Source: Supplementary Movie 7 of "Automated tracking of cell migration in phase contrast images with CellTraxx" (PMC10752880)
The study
The authors present CellTraxx, a free program that finds and tracks unlabelled cells in phase contrast time-lapse images, and test it on several human cell lines and types of migration assay.

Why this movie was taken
It is one of a set filming cell lines of different shape and speed. It shows MDA-MB-231 human breast adenocarcinoma cells, untreated, seeded sparsely in a 96-well plate so that single cells can migrate at random (no wound, no collagen). Single panel, phase contrast, 10X objective, Incucyte S3; one image every 10 min for 10 h. Scale bar 100 µm. There is no fluorescence: the colours are drawn by the software. Each coloured dot marks a cell that is part of a valid track, and the line behind it is the path taken so far; the colour only tells tracks apart. Cells without a dot are not in a valid track. Flat-field correction was used to even out the background. The thin dark rectangle near the image edge is probably the limit of the analysed area (not stated).

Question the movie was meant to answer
How do individual cells move over time, and how well do the software's dots and lines follow them?

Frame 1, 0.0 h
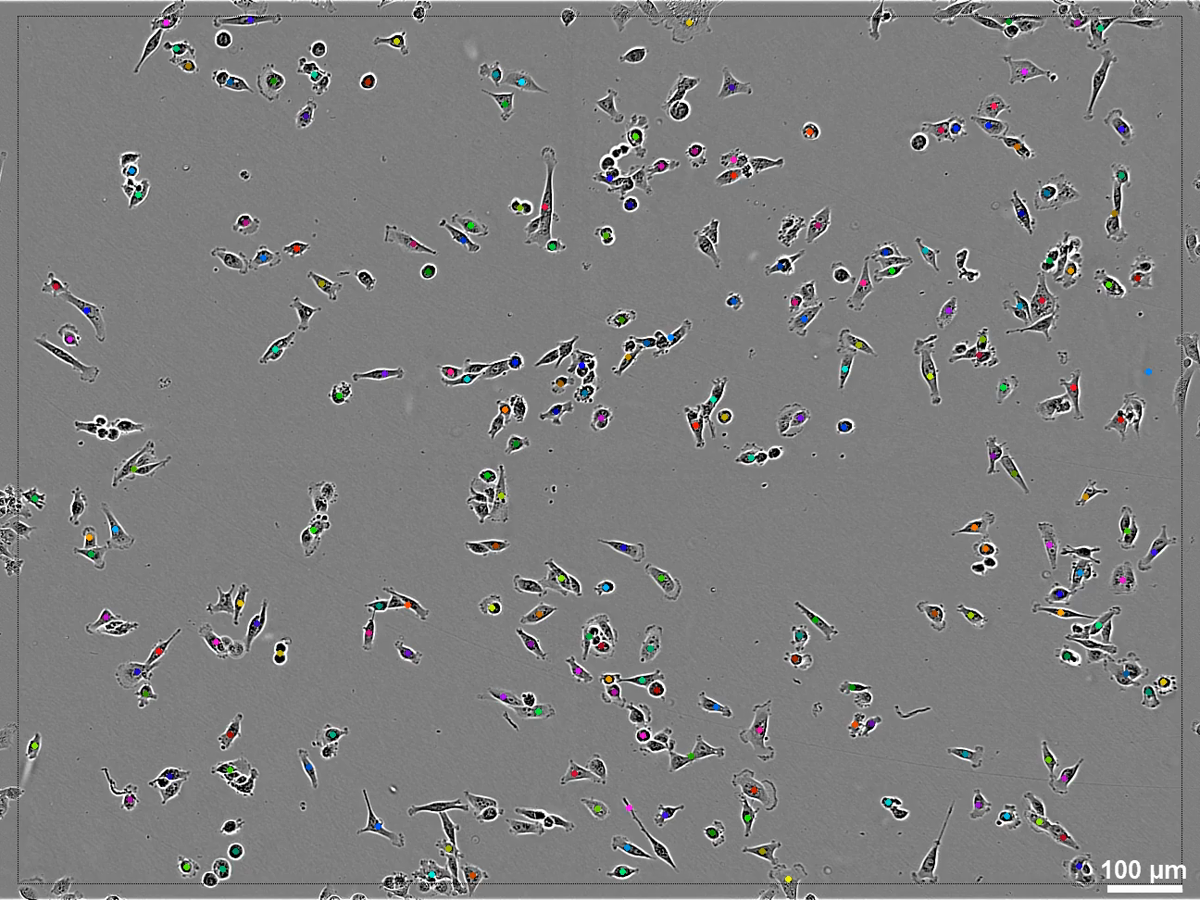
These MDA-MB-231 cells are sitting as separate individuals or small loose groups on open plastic, with room to crawl in any direction. The line is known to be mesenchymal-like, with little E-cadherin, so its cells usually migrate singly. In such cells, Rac- and Arp2/3-driven actin assembly pushes out a lamellipodium, integrins grip the substrate, and myosin II pulls the rear forward. With no wound or imposed gradient, direction should depend mainly on each cell's own polarity and on chance contacts, and the movie tests how fast and how persistently each one moves.

The population is already mixed in shape. Many cells are spindles, some with a broad, thin lamella at one end and a narrow tail at the other, which suggests front–rear polarity; a few trail very long processes, perhaps slow-releasing rears. Others are spread with ruffled margins. Compact, bright-rimmed round cells have little adhesion area; they could be in mitosis, still attaching or dying, and one frame cannot separate these. Touching pairs may be recent daughters or chance neighbours.

No paths exist yet, so movement is still unknown. Most dots sit on cell bodies, but some touching cells share one, including a dot at the junction of two cells, and one marks apparently empty substrate, so not every track will report a single cell.

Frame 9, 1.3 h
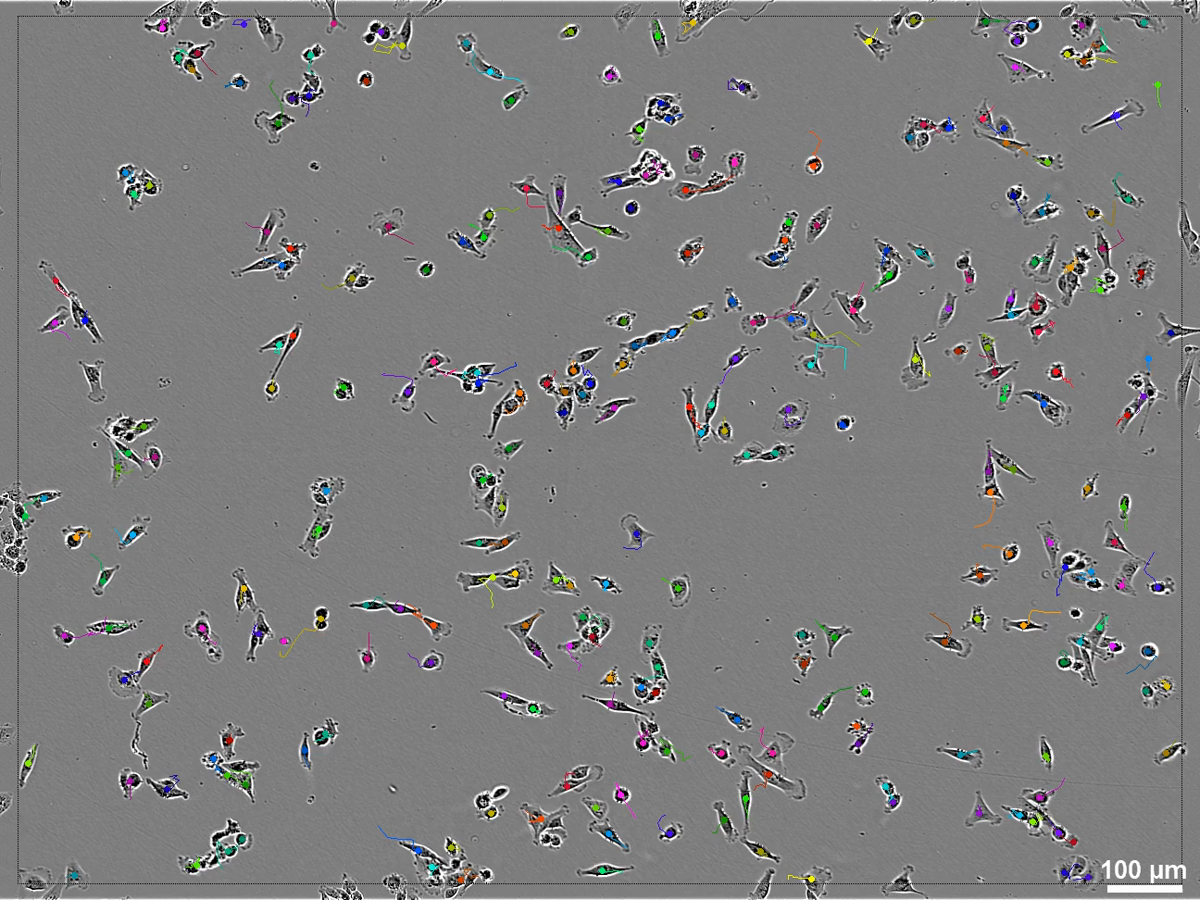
The cells are migrating individually with no shared heading, and speed varies widely. One spindle leaves a loose group of cells while another crawls roughly 50 µm up to a neighbouring pair, so contacts form and break, as expected with weak cell–cell adhesion. One cell turns sharply twice and ends much closer to its start than its path length suggests; probably its lamellipodium collapsed and Rac-driven protrusion restarted on another side. Many other cells change shape but barely shift, as if competing protrusions pull against each other.

The population is also dividing. A smooth sphere toward the upper right is cut into two equal bodies at 0.3 h, and a round pair below the upper-centre clump elongates and pulls apart by 1.0 h, still joined by a thin thread. Cytokinesis is the likely reading of both, although chromosomes are not visible.

The cell with the very long process keeps it until about 0.7 h, then shortens and broadens by 1.2 h, which fits late release of an adherent tail followed by myosin contraction. In the upper-centre clump, cells that were spread at the start draw into a compact, bright group by about 1.2 h.

One round cell travels about 45 µm while round, by weakly adherent crawling or passive drift. A few dots rest on bare substrate, so those tracks say nothing reliable about motility.

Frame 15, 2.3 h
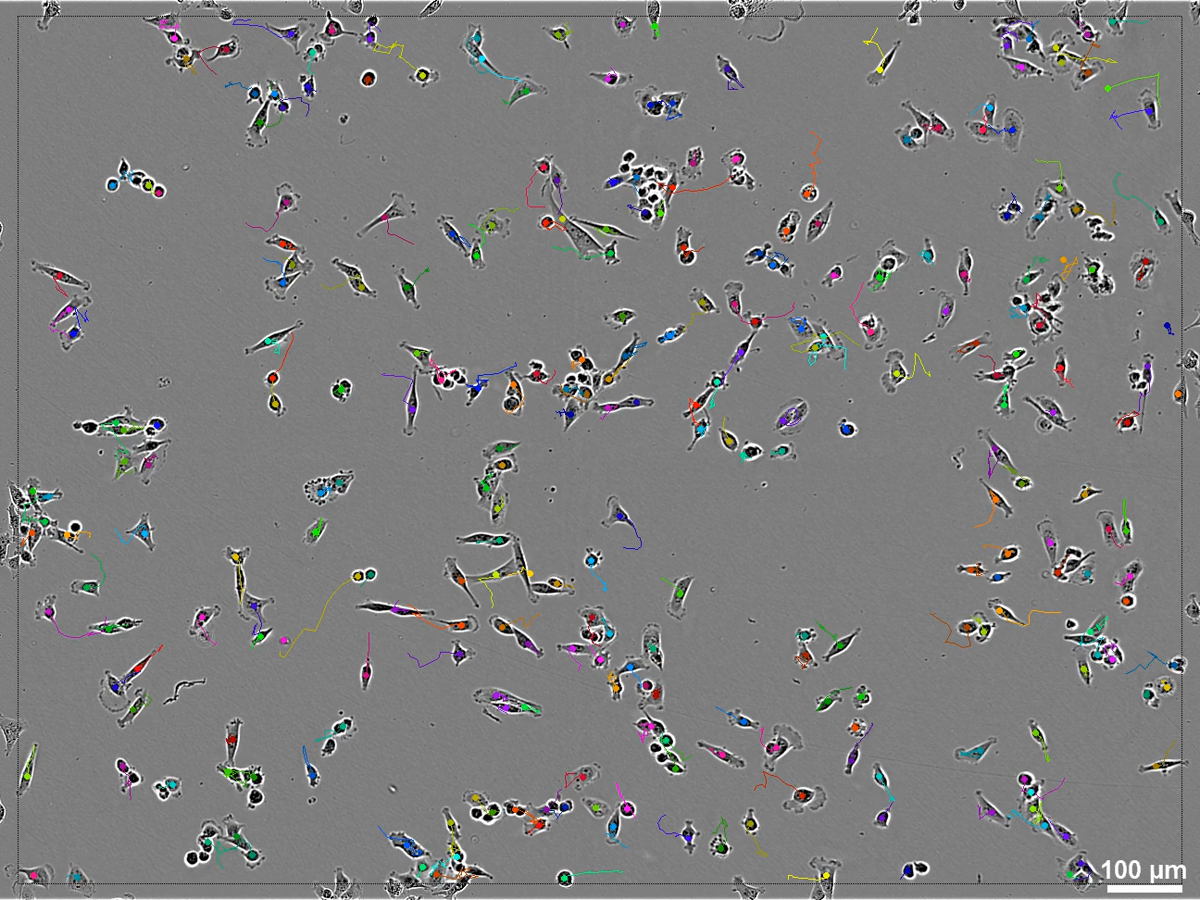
The cells keep making and breaking brief contacts, which again fits weak cell–cell adhesion. Right of centre, one spindle stretches end to end onto a V-shaped pair, forming a string by 1.8 h, while two linked cells below part at about 2.2 h and one then rounds. A compact clump in the upper left has loosened into a chain of bright, round cells.

Rounding is much faster than migration. One spindle collapses to a sphere between 1.7 and 1.8 h, and another rounds by about 1.5 h and stays round to 2.3 h. Adhesion disassembly plus cortical myosin tension would do this; the second cell could be in mitosis, but no daughters are visible.

The round cell that moved earlier goes another 35–40 µm on nearly the same line, and a round doublet travels about 80 µm, turning as it goes. Their different headings argue against one uniform drift; rolling in local currents or weakly adherent crawling remain possible.

Dots on bare substrate persist; one has jumped about 70 µm.

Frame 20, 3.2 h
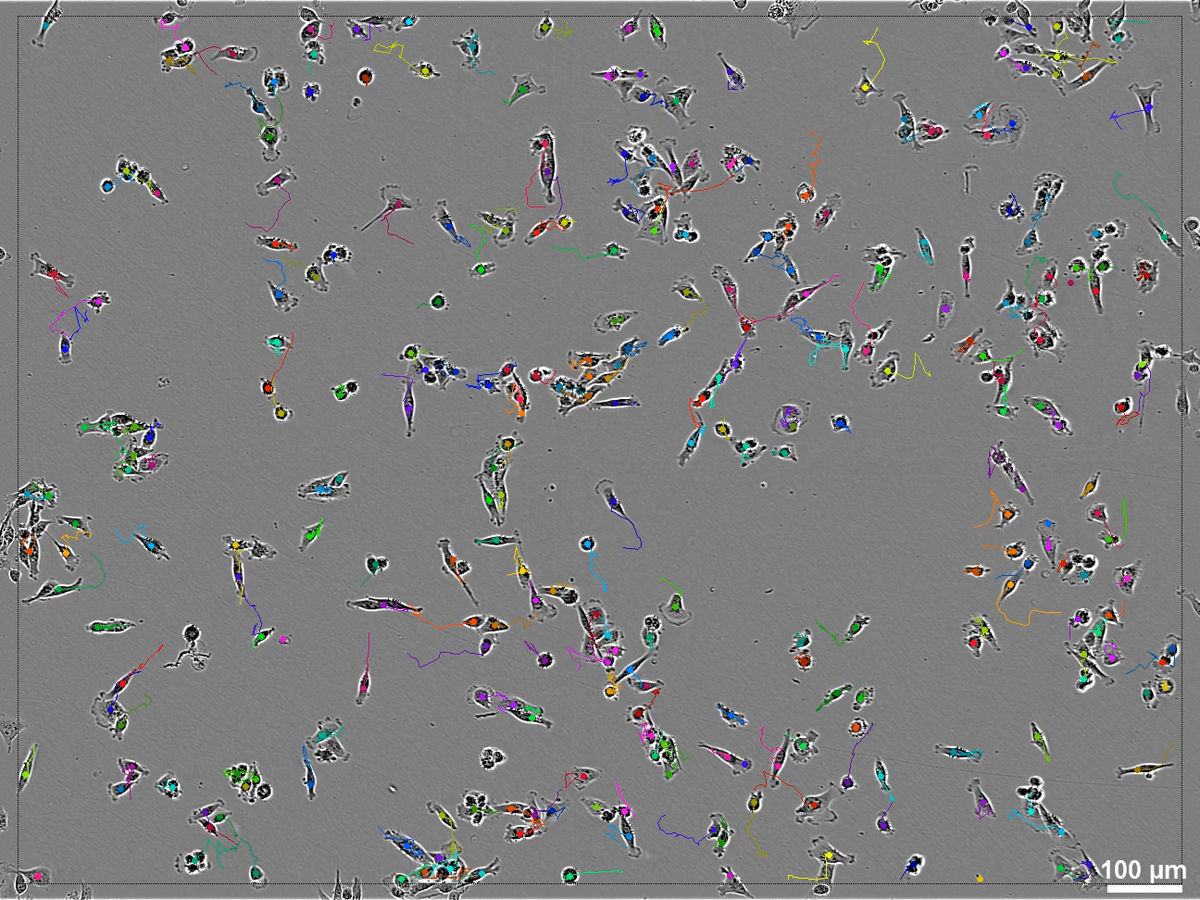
Re-spreading now dominates. In the upper-centre clump, tightly packed round cells flatten and elongate from about 2.7 h, leaving only a few bright spheres by 3.2 h. Several of these cells were already spread at the start and drew into a tight, rounded group only between about 0.7 and 2 h, so this is recovery from contraction and not first attachment. Probably new integrin adhesions now support actin-driven protrusion away from the group. The central clump also loosens, while the upper-left chain lags: its end cell elongates but its middle stays round.

The shape switch runs both ways. Below the upper-centre clump's left side, a spindle collapses to a sphere between 2.5 and 2.7 h, while the round cell beside it elongates by 3.2 h. The round cell that had travelled furthest in a straight line has stalled but not spread. Just below the centre, the spindle that rounded at 1.8 h is still a smooth sphere more than an hour later, so mitosis is a reasonable suspicion there.

One three-cornered cell near the centre resolves its competing protrusions by 3.0–3.2 h into a single broad front and narrow tail. Another cell moves about 45 µm toward the V-shaped group and meets a round cell at its front by 3.0 h.

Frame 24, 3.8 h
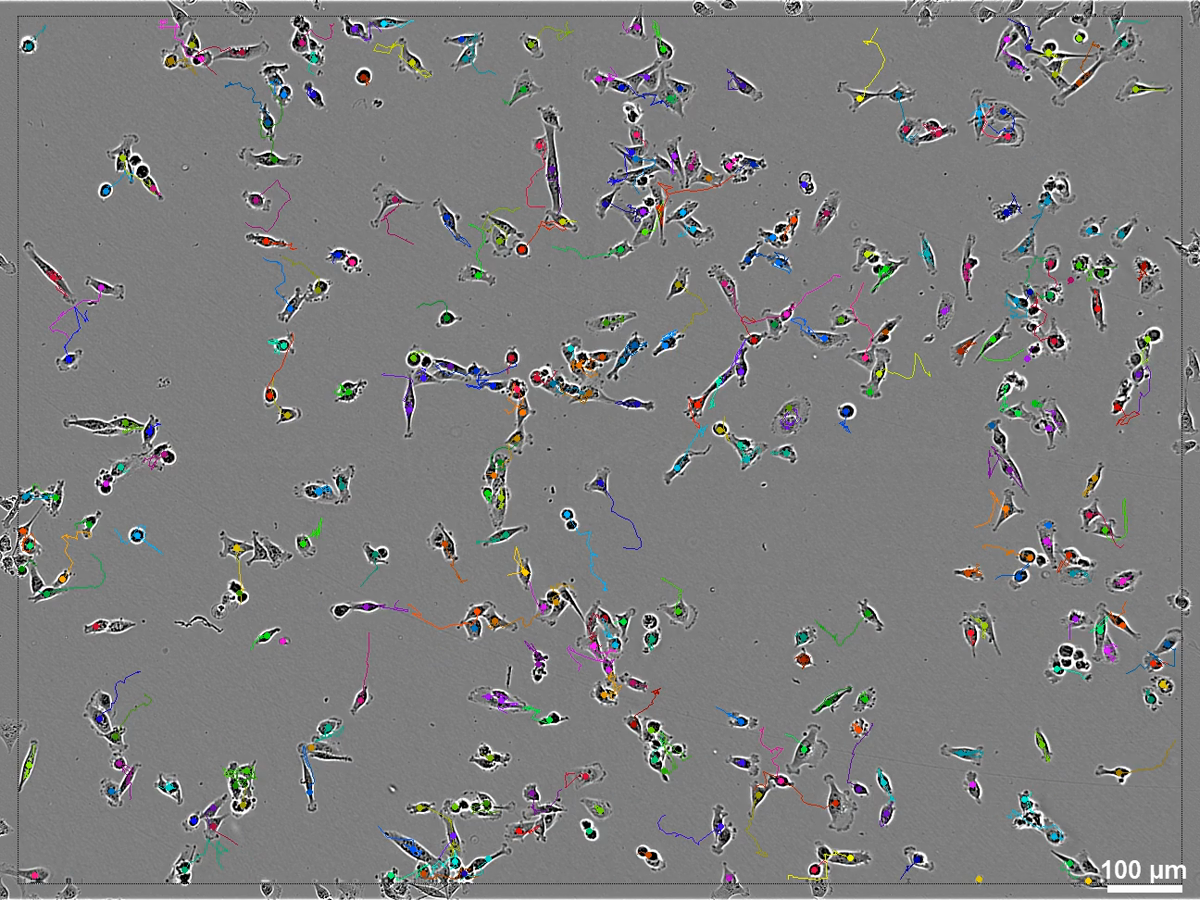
Division is the clearest event here. Just below the centre, the cell that has been a smooth sphere since 1.8 h stretches into two swollen ends at 3.3 h and is two equal, touching spheres by 3.8 h. That is what cytokinesis would produce, with an actomyosin ring pinching a mitotically rounded cell, though chromosomes are not visible. A sphere left of the lower-central clump breaks into lobes by 3.8 h; division with blebbing daughters now fits at least as well as apoptosis.

Rounding continues: an isolated spindle on the left becomes a smooth sphere between 3.2 and 3.3 h and stays so. Another sphere on the left, beside a thread-like structure, becomes a cluster of round bodies by 3.5 h. The cluster shifts about 35 µm between 3.7 and 3.8 h, leaving the thread behind, which favours passive transport of weakly attached cells. The round cell that had travelled furthest turns into a pale, lobed body by 3.7 h without spreading, so it may be dying.

One apparent contraction is probably two cells. Right of the centre, a crawling spindle and the round cell it met form a body about 110 µm long at 3.3–3.5 h, then resolve by 3.7 h into a short spindle and an angular cell with its own dot. A nearby spindle crawls almost straight, yet covers only about 15 µm.

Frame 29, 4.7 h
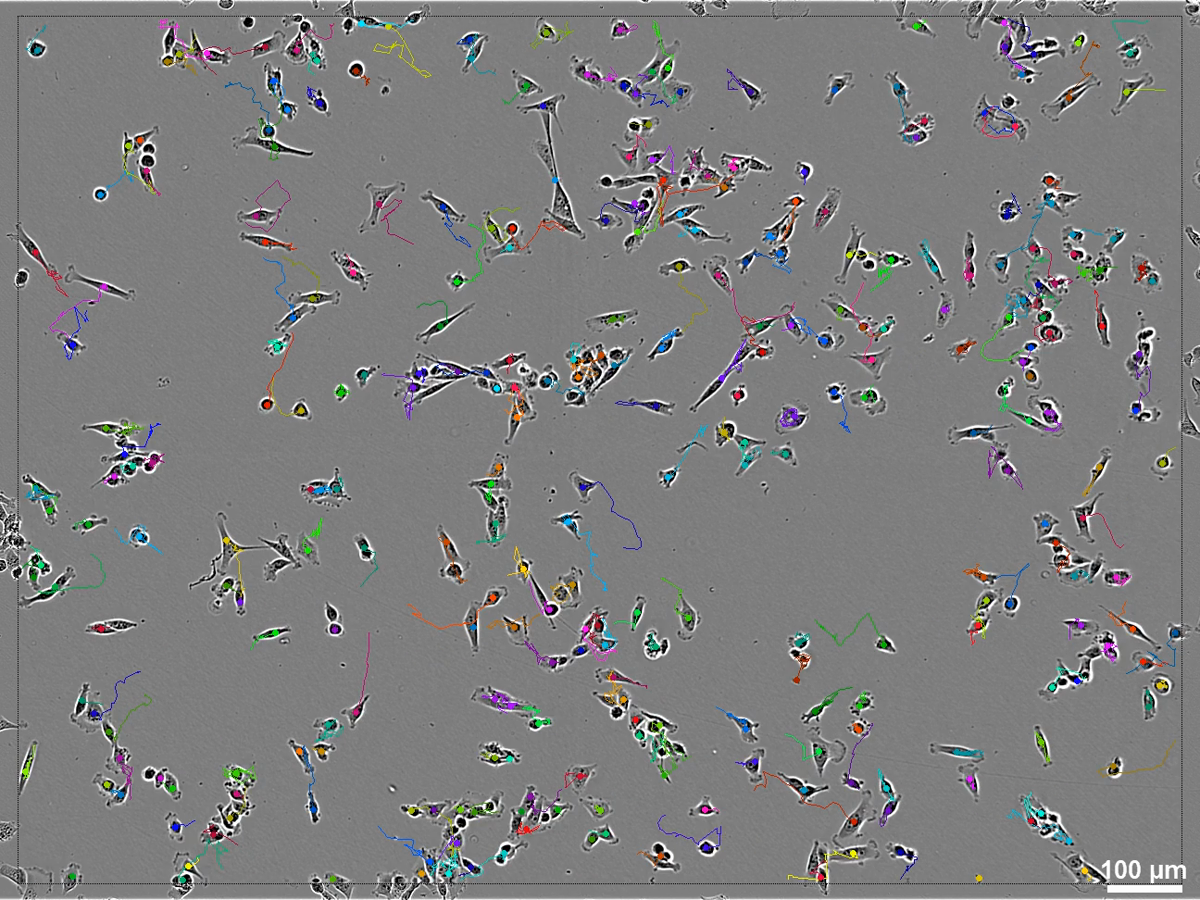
The cells are completing divisions and recovering from contraction. The isolated cell on the left that rounded at 3.3 h stays a smooth sphere to 3.8 h, becomes two bodies at 4.0 h, and these press back together by 4.5 h. The pair just below the centre also flattens into one outline by 4.7 h. Daughters that cling together before spreading would explain this: in other cells, mitosis weakens grip on the matrix while strengthening adhesion to neighbours (PMC10104879). A sphere right of centre likewise becomes two-lobed at 4.2 h and stays so; division is likely.

The cluster of bright spheres near the right edge roughens from 4.2 h and is a ragged chain by 4.7 h. Several of its cells were spread at 3.3 h and contracted only afterwards, so this is re-spreading, as expected if integrin adhesions re-form and actin protrusion follows. A nearby cell is just as reversible: elongated at 4.2 h and round again by 4.3 h.

The very long upper-centre structure stays thick until 4.5 h, then has a narrow waist between two broad ends by 4.7 h. Opposing lamellae may be stretching one cell, or two aligned cells may be separating.

Right of centre, a cell compacts against a spindle at 4.5 h and its dot is missing by 4.7 h, so contact probably ended the track, not migration.

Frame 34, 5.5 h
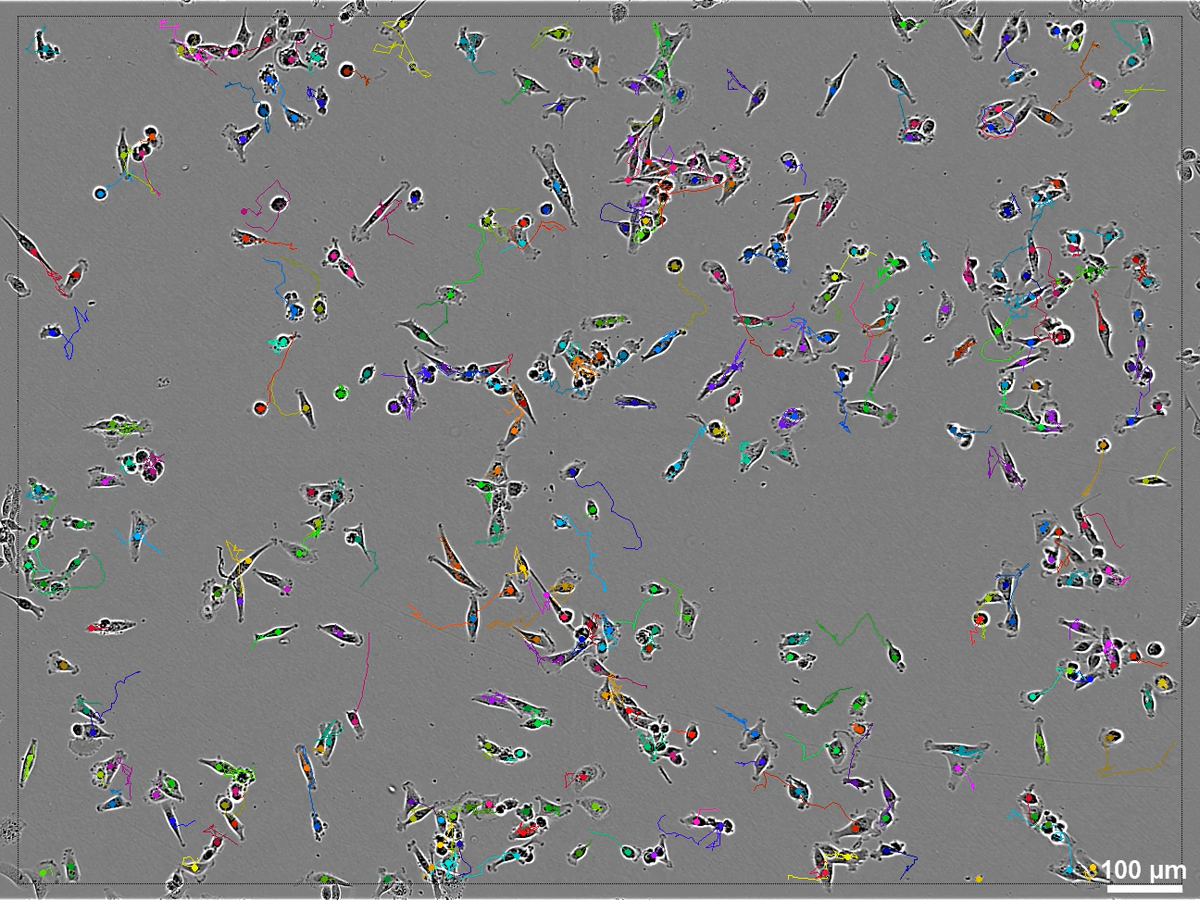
Daughter cells now part. Just below the centre, the pair that cleaved by 3.8 h and then shared one outline separates into two bodies by 5.0 h, each with its own dot, beside the cell with the long curving path. The mother had been a smooth sphere for over an hour, so this completes an ordinary division.

Contraction without division looks different. On the upper left, a spindle about 95 µm long collapses within 10 min, by 4.8 h, to a ruffled body about 30 µm across, and is extending again by 5.3–5.5 h. Its margin stays ruffled and never cleaves, which fits end adhesions failing under myosin tension and then re-forming. In other cells, partial loss of adhesion is enough to trigger actomyosin-driven rounding outside mitosis (PMC10165398). Two other cells instead become smooth spheres: a lone cell below the upper-centre clump by 5.2 h, and an upper-left spindle by 5.5 h, whose dot sits beside it on bare substrate because the track missed the change.

The long upper-centre structure holds its two broad ends until 5.0 h and by 5.2 h is a small upper cell overlapping a long lower spindle. This favours the two-cell reading, although traction tearing one cell is not excluded. A short spindle right of the upper-centre clump roughly doubles its length, to about 95 µm.

